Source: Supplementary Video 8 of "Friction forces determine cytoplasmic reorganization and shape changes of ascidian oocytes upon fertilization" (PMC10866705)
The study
The authors film unfertilized and fertilized ascidian oocytes and measure their mechanics, to learn how the actomyosin cortex under the surface and the myoplasm, a mitochondria-rich layer just beneath it, relate to shape changes of the egg.

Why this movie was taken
It is a local mechanical test on a living, unfertilized, dechorionated oocyte. A glass micropipette (about 20 µm inner diameter) is placed at the vegetal pole and holds a constant suction below the critical pressure needed to overcome the surface tension. Single panel, confocal fluorescence. Blue to white: MitoTracker Deep Red, which labels mitochondria and so marks the myoplasm; actin and the cell membrane are not labelled here. The two white lines at the right are drawn on and mark the pipette walls. Time interval 1 s; about half the file's frames are repeats. No clock is printed, and when suction starts relative to the first frame is not stated. Scale bar 30 µm according to the caption.

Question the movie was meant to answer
Does the myoplasm near the pipette change in shape or position during suction, and if so, where and when?

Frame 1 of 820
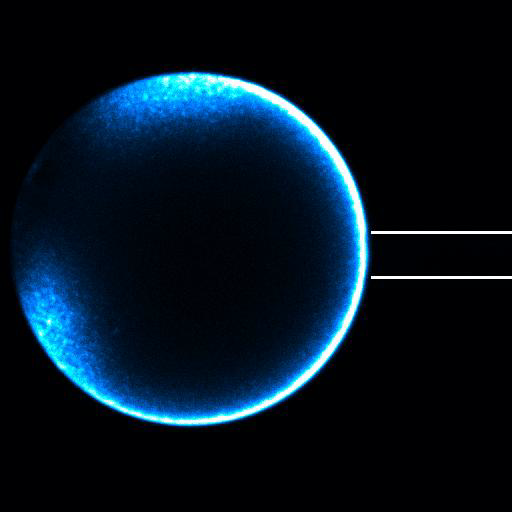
This is an unfertilized ascidian oocyte, a single large cell that in this species is known to wait in meiotic metaphase I. A thin, contractile actomyosin cortex, unlabelled here, lies under its membrane. Just inside sits the myoplasm, a layer packed with mitochondria that is later inherited mainly by tail muscle. After fertilization, cortical contraction toward the vegetal pole is known to drag the myoplasm along, so how tightly the layer is coupled to the cortex, and whether it stretches or bends, shapes the egg.

MitoTracker shows the myoplasm as a cup, thin and dense over the vegetal half facing the pipette. It broadens into looser, speckled shoulders toward the animal side, then leaves a nearly mitochondria-free gap opposite the pipette, where the meiotic spindle would be expected. The yolky interior is almost unlabelled.

Suction will pull on a small vegetal patch, below the pressure needed to overcome surface tension, testing whether the myoplasm follows the surface or deforms by itself. For now the egg is round, no tongue enters the pipette, and the myoplasm runs smoothly past its mouth, so the layer looks undeformed, whether or not suction has begun. The vegetal signal is near saturation, so shape will be more informative than brightness.

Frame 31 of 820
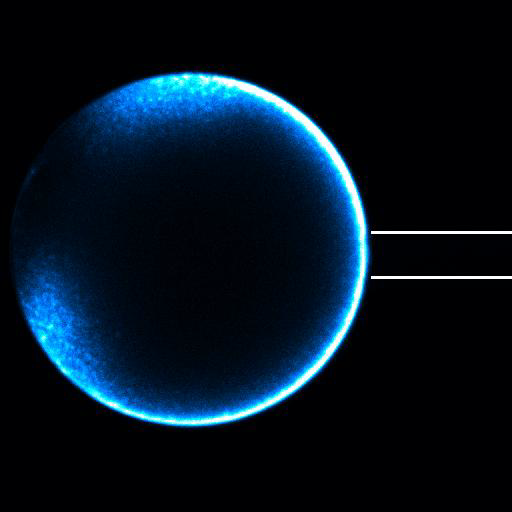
The myoplasm still holds its shape beside the pipette: the mitochondrial layer follows the egg's round outline past the mouth, with no tongue or new fold. It is either not yet loaded or resisting the load with too little strain to see, and without a known suction start these cannot be separated.

The mitochondria in the loose animal-side shoulders also keep their arrangement, with the same pair of bright clusters recognisable throughout, so there is no obvious mixing or streaming. These clusters and a speck on the mitochondria-poor animal rim creep about 2 to 3 µm along the surface in the same rotational sense, and the opposite shoulder seems to shift likewise. That fits the whole egg turning by about two degrees. A cortical contraction of the kind known after fertilization should instead draw both shoulders vegetally. The shoulder near the clusters dims slightly, probably from bleaching or focus drift rather than loss of mitochondria.

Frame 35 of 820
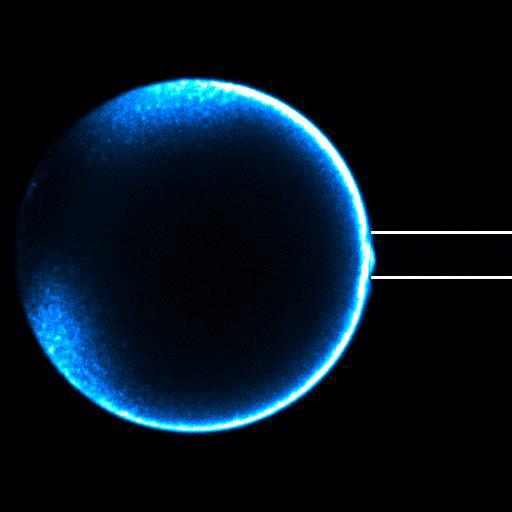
The vegetal surface is now being drawn into the pipette, so suction is clearly acting. The onset is abrupt: the myoplasm at the mouth is still in place at frame 31, swells outward within about a second, and by the next second a small cap extends roughly 2 µm inside.

The cap carries weaker MitoTracker signal than the layer behind it, whose bright band still runs almost continuously across the mouth. Probably the membrane and cortex, with some mitochondria, yield first while the dense myoplasm lags. Thinning of the layer, or cap tissue lying partly out of focus, could look the same.

In the same two seconds the whole oocyte slides about 2 µm toward the pipette and nearly 3 µm sideways, which centres it on the pipette axis, as expected if suction seats it on the rim. Both shoulders and the vegetal layer turn together by about 2 degrees, so the egg rolls as it seats rather than its mitochondria streaming toward the load.

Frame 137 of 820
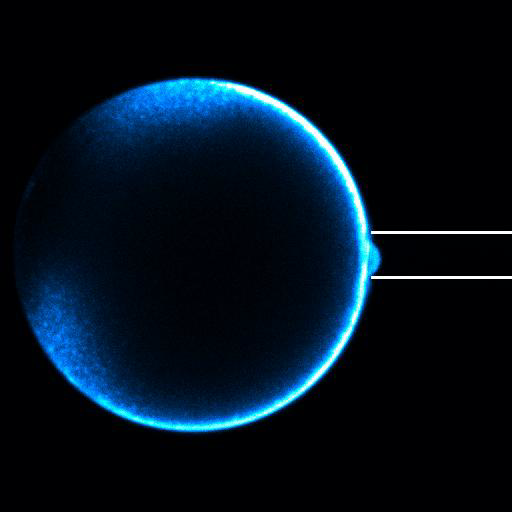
The vegetal surface keeps yielding to the held suction, but slowly: over roughly 50 s the cap grows from about 2 to 4 µm past the mouth, with its advance tapering. This creep suggests a viscoelastic response settling toward a limit, and the cap remains a shallow dome, as expected below the critical pressure.

Mitochondria now fill the cap fairly evenly, so myoplasm enters it and this is not an empty membrane bleb. Even so, the dense band still crosses the mouth, its inner face barely bent, and it has dimmed most beside the cap. Probably the outer myoplasm is drawn out with the cortex, thinning the layer locally, while its deeper part resists; out-of-focus overlap could exaggerate this separation.

Elsewhere the layer is unstrained: the bright mitochondrial clusters in the animal-side shoulder stay put while still recognisable, so the earlier roll has essentially stopped and no mitochondria stream toward the load. Both shoulders fade gradually in place, which supports bleaching.

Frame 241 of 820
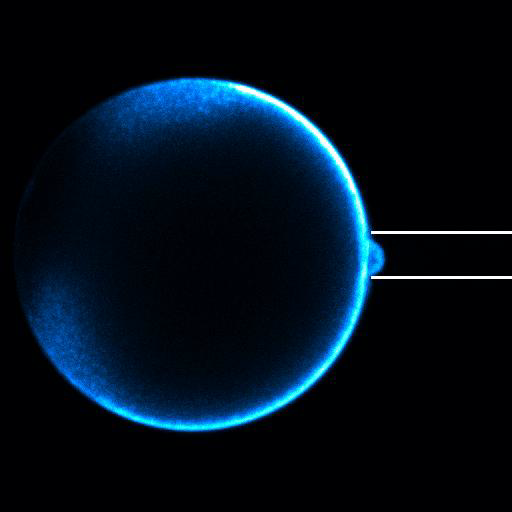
The vegetal surface keeps creeping into the pipette under held suction. Over roughly 50 s the cap lengthens from about 4 to 6 µm, hardly advancing at first, then gaining most of this length in the last 15 to 20 s. The earlier reading that the creep was settling toward a limit now looks wrong. The cortex probably yields in steps, as actomyosin remodels or its hold on the layer beneath loosens, though a small pressure drift could do the same.

The cap has become a rounder dome, with mitochondria now brighter along its edge than in its core. This suggests that outer myoplasm stays attached to the cortex and bends with it, while mitochondria-poor cytoplasm enters behind. The dense band still crosses the mouth almost straight, however, so either the deeper myoplasm resists or tissue outside the focal plane overlaps it.

Away from the mouth, the myoplasm fades broadly without moving vegetally, consistent with bleaching, so the strain remains local.

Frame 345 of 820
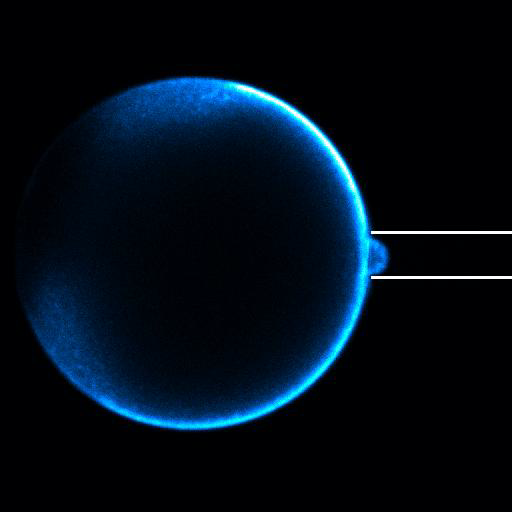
The vegetal surface goes on creeping into the pipette, but more slowly and smoothly than in the last step: over roughly 50 s the cap lengthens from about 6 to 8 µm, with no sudden jump. The cap is now nearly a hemisphere across its visible width. For a surface held by tension alone, that is about the shape of greatest resistance, so continued creep would mean the suction is close to the critical pressure or the cortex's tension is slowly relaxing.

Within the cap, the mitochondrial rim now stands out around a darker core. This strengthens the idea that a thin outer part of the myoplasm bends with the cortex while mitochondria-poor cytoplasm fills in behind. The main layer still crosses the mouth with its inner face barely bent, so the deeper myoplasm probably resists, though out-of-focus overlap remains possible.

Both animal-side shoulders stay in place while the lower-contrast one fades steadily, probably by bleaching, so the deformation remains local.

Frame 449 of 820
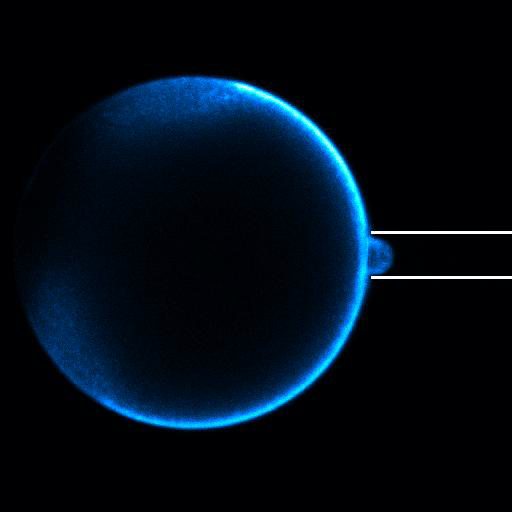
The vegetal surface keeps creeping into the pipette at about the same rate: over roughly 50 s the cap lengthens smoothly from about 8 to 10 µm. It is now longer than half its visible width, a blunt finger rather than a hemisphere. A surface held by constant tension alone would be expected to run away at this stage under fixed suction. The slow advance instead suggests added viscous or elastic resistance from the cortex and myoplasm, unless unlabelled membrane makes the real cap wider and flatter than MitoTracker shows.

Mitochondria still line the cap's edge, so some outer myoplasm keeps following the cortex, but the core is now mottled rather than simply dark. A few mitochondria are probably carried in with the cytoplasm. The main layer still crosses the mouth with its inner face nearly unbent.

The dense layer seems to begin very slightly farther vegetally at both shoulders, but its continuing fade could produce that apparent retreat without cortical contraction.

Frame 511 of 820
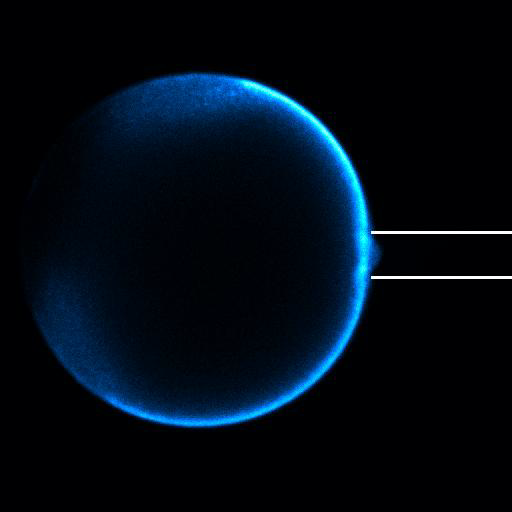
The vegetal surface is now recoiling out of the pipette, so the long inward creep has reversed. The cap first gains about another half micrometre over some 7 s, faster than before, and then shortens to about 4 µm, quickly at first (about 0.3 µm/s) and then more slowly.

The rest of the vegetal pole changes with it. The egg moves about 2 µm toward the pipette, the surface on both sides of the mouth flattens by 1.5 to 2 µm, fading out about 40 µm from the axis, and fine texture in the neighbouring myoplasm shifts about 1 µm toward the mouth. The distant shoulders move much less. A simple drop in suction should let the pole round up and push surface away from the mouth, so local shortening of the vegetal cortex is the likelier cause. Pressure and actomyosin are unseen, however, and a moved pipette or changed focus could contribute.

As the cap shrinks and dims, the myoplasm across the mouth brightens and thickens into uneven knots, its inner face now slightly wavy. Mitochondria drawn out with the cortex are probably being pushed back while the surface around them closes in, which compresses or slightly buckles the layer.

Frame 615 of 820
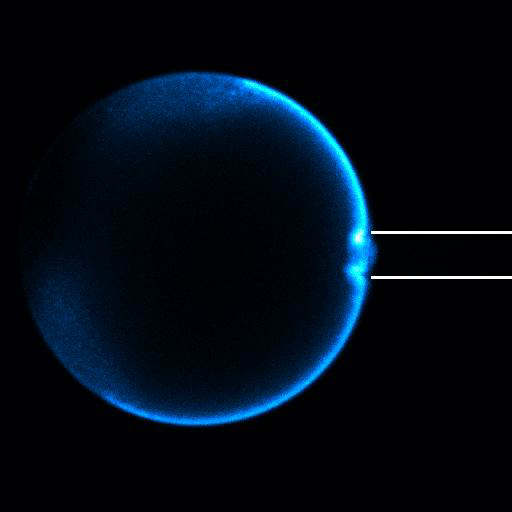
The myoplasm is now folding inward at the pipette mouth, so the recoil has deformed the layer more than the pull did. Over roughly 50 s, the two mitochondrial knots, about 14 µm apart beside the pipette walls, grow brighter and bulge into the yolk, the deeper one by about 3 µm. Their persistence at the same sites in an almost stationary egg favours real buckling over a shifted optical section. Beyond the mouth the layer stays smooth, but its texture on both sides moves about another micrometre toward the mouth. Probably the vegetal cortex, including the part that was stretched into the pipette, shortens and compresses the attached myoplasm, which bends inward because it cannot shorten as much.

The cap holds at about 4 µm, retreats to about 1 µm by mid-interval, level with the egg's own outline, then edges back out to 2 or 3 µm. The folds deepen by roughly a further micrometre after the retreat ends, so cap withdrawal alone does not set their depth.

The flattening beside the mouth is greatest early and has eased by about a third or more by the end, as the cap starts out again. That pairing fits a contracted vegetal cortex beginning to relax under unchanged suction, though renewed suction could also re-extend the cap.

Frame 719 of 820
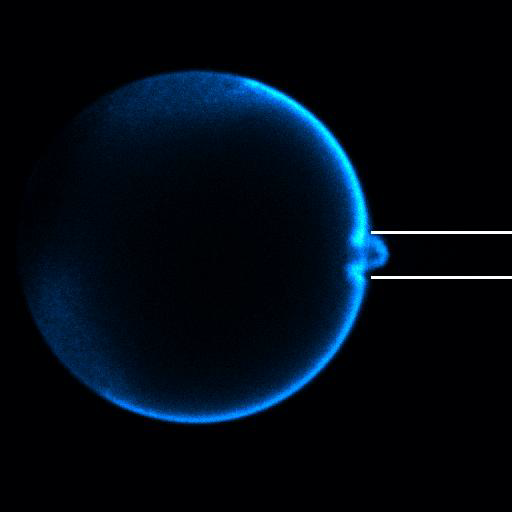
The vegetal surface is being drawn into the pipette again, then begins to give way. The cap lengthens from about 3 to 9 µm in the first 40 to 45 s, peaks, and has already slipped back by nearly 1 µm by the end. It advances at about 0.15 µm/s, several times faster than during the first pull, so the cortex may have been softened or its grip on the myoplasm loosened by that cycle; stronger suction would look the same. While the cap grows, the flattened vegetal surface rounds up again and the egg eases back from the pipette, which suits a relaxing vegetal cortex under steady suction at least as well as renewed suction.

Mitochondria again line the cap around a darker core, so some outer myoplasm follows the cortex. Between the two folds the layer thins and dims, probably because its mitochondria are drawn outward.

The folds lose brightness, and the shallower one flattens somewhat, but both stay in place flanking the cap's base. Re-stretching therefore only partly undoes the buckling, which suggests a slow or lasting rearrangement of the myoplasm. Farther along the vegetal surface the layer remains smooth.

As the cap slips back, slight flattening returns beside the mouth.

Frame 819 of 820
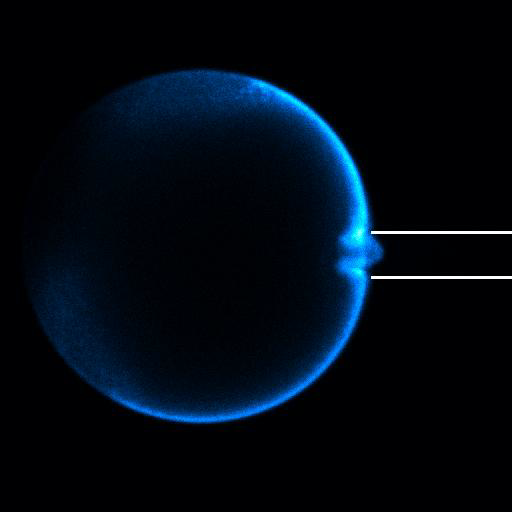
The vegetal pole is contracting locally and the myoplasm is again folding inward, as in the first withdrawal. The cap shortens from about 8 to 6 µm, mostly in the first 15 to 20 s of this roughly 50 s interval, and then nearly stalls. Meanwhile the egg moves about 2 µm toward the pipette and the surface beside the mouth flattens by up to about 3 µm, more than the first time, before easing slightly. Myoplasm texture on both sides shifts about 2 µm toward the mouth, and more than 1 µm even toward the shoulders.

Surface converging on the mouth while the cap withdraws is hard to explain by reduced suction alone. Contraction of the vegetal cortex would produce the withdrawal, flattening and gathering together, though pressure and actomyosin remain unseen.

Both folds regain brightness and push about 4 µm farther into the yolk at their earlier sites, still deepening for some 20 s after the cap has stalled. Cap recoil alone therefore does not set fold depth; continued cortical shortening, or relaxation of the crowded layer, probably adds to it. Reuse of the same sites suggests weak hinges left in the myoplasm, unless the pipette rim fixes them.

The cap's dark core fills in as it shrinks, probably because its mitochondria-lined sides close together. Beyond the mouth, the layer gathers without folding, so buckling remains local.

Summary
An unfertilized oocyte resists pipette suction with its actomyosin cortex and the mitochondria-rich myoplasm beneath it. Times assume two file frames per second of recording; lengths assume the drawn walls are 20 µm apart, which may overstate them by about a tenth, judging from egg size in the study's other movies. Until about 15 s the myoplasm was smooth. By about 17 s the vegetal surface entered the pipette, and it crept unevenly to about 10 µm by 230 s. Mitochondria lined the cap, so some outer myoplasm followed the cortex, while the main layer stayed nearly straight across the mouth.

From about 232 s the cap recoiled to about 4 µm by 255 s and about 1 µm by 280 s, and two folds grew into the yolk through 307 s. The cap re-extended to about 9 µm by 351 s while the folds dimmed, then shortened to 6 µm by 409 s as they deepened. In both withdrawals the vegetal surface flattened around the mouth, by up to about 2 and then 3 µm. The egg moved toward the pipette, and neighbouring myoplasm gathered 1 to 2 µm toward the mouth from each side. The flattening eased as the cap re-extended. With suction described as constant, two bouts of local cortical contraction are the likelier cause; pressure changes or pipette movement cannot be excluded. Most of the general dimming is probably bleaching.

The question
Yes: the myoplasm changes shape and position at the pipette. A thin outer part is drawn into the cap from about 17 s (frames 35 to 449; clear at 137 and 345). The main layer then folds inward at two sites inside the mouth, beginning as knots by 255 s (frame 511), clear at 307 s (615) and deepest from about 397 to 409 s (795 to 819). Beyond the mouth the layer stays smooth, but it flattens and shifts toward the mouth during each withdrawal (clear at 541 and 795).

The movie answers where and when clearly, but why only partly. Folding accompanies cap withdrawal and convergence of the surrounding surface, not the first pull, which supports compressive buckling. Pressure and cortex are unseen, and one optical section cannot exclude overlap at the mouth.

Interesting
1. The pole flattens and gathers toward the mouth while the cap withdraws. In the study's other movies, fertilized and ionomycin-treated eggs also fold their vegetal myoplasm without a pipette, as vegetal actin signal rises. Holding the pole may therefore trigger local contraction. I am confident of the movement, moderately of the cause. Logged pressure and pipette position, with actin, myosin and calcium imaging and a myosin inhibitor, would test it.

2. The folds dim but persist during re-extension, then deepen at the same sites, continuing for about 20 s after the cap stalls. The myoplasm may retain weak hinges, or the pipette rim may simply set the positions. I am confident of the reuse, unsure of the cause. Repeating cycles after moving the pipette or changing its diameter would separate these.

3. The second extension is several times faster than the first, and cap mitochondria form a rim around a darker core. The first cycle may soften the cortex or loosen its grip on deeper myoplasm, letting mitochondria-poor cytoplasm enter. Confidence is low for softening, since a relaxing contraction or different pressure would also speed it, and moderate for the rim. Identical logged pressure steps, with membrane, actin and mitochondria labelled, would show whether the layers separate.

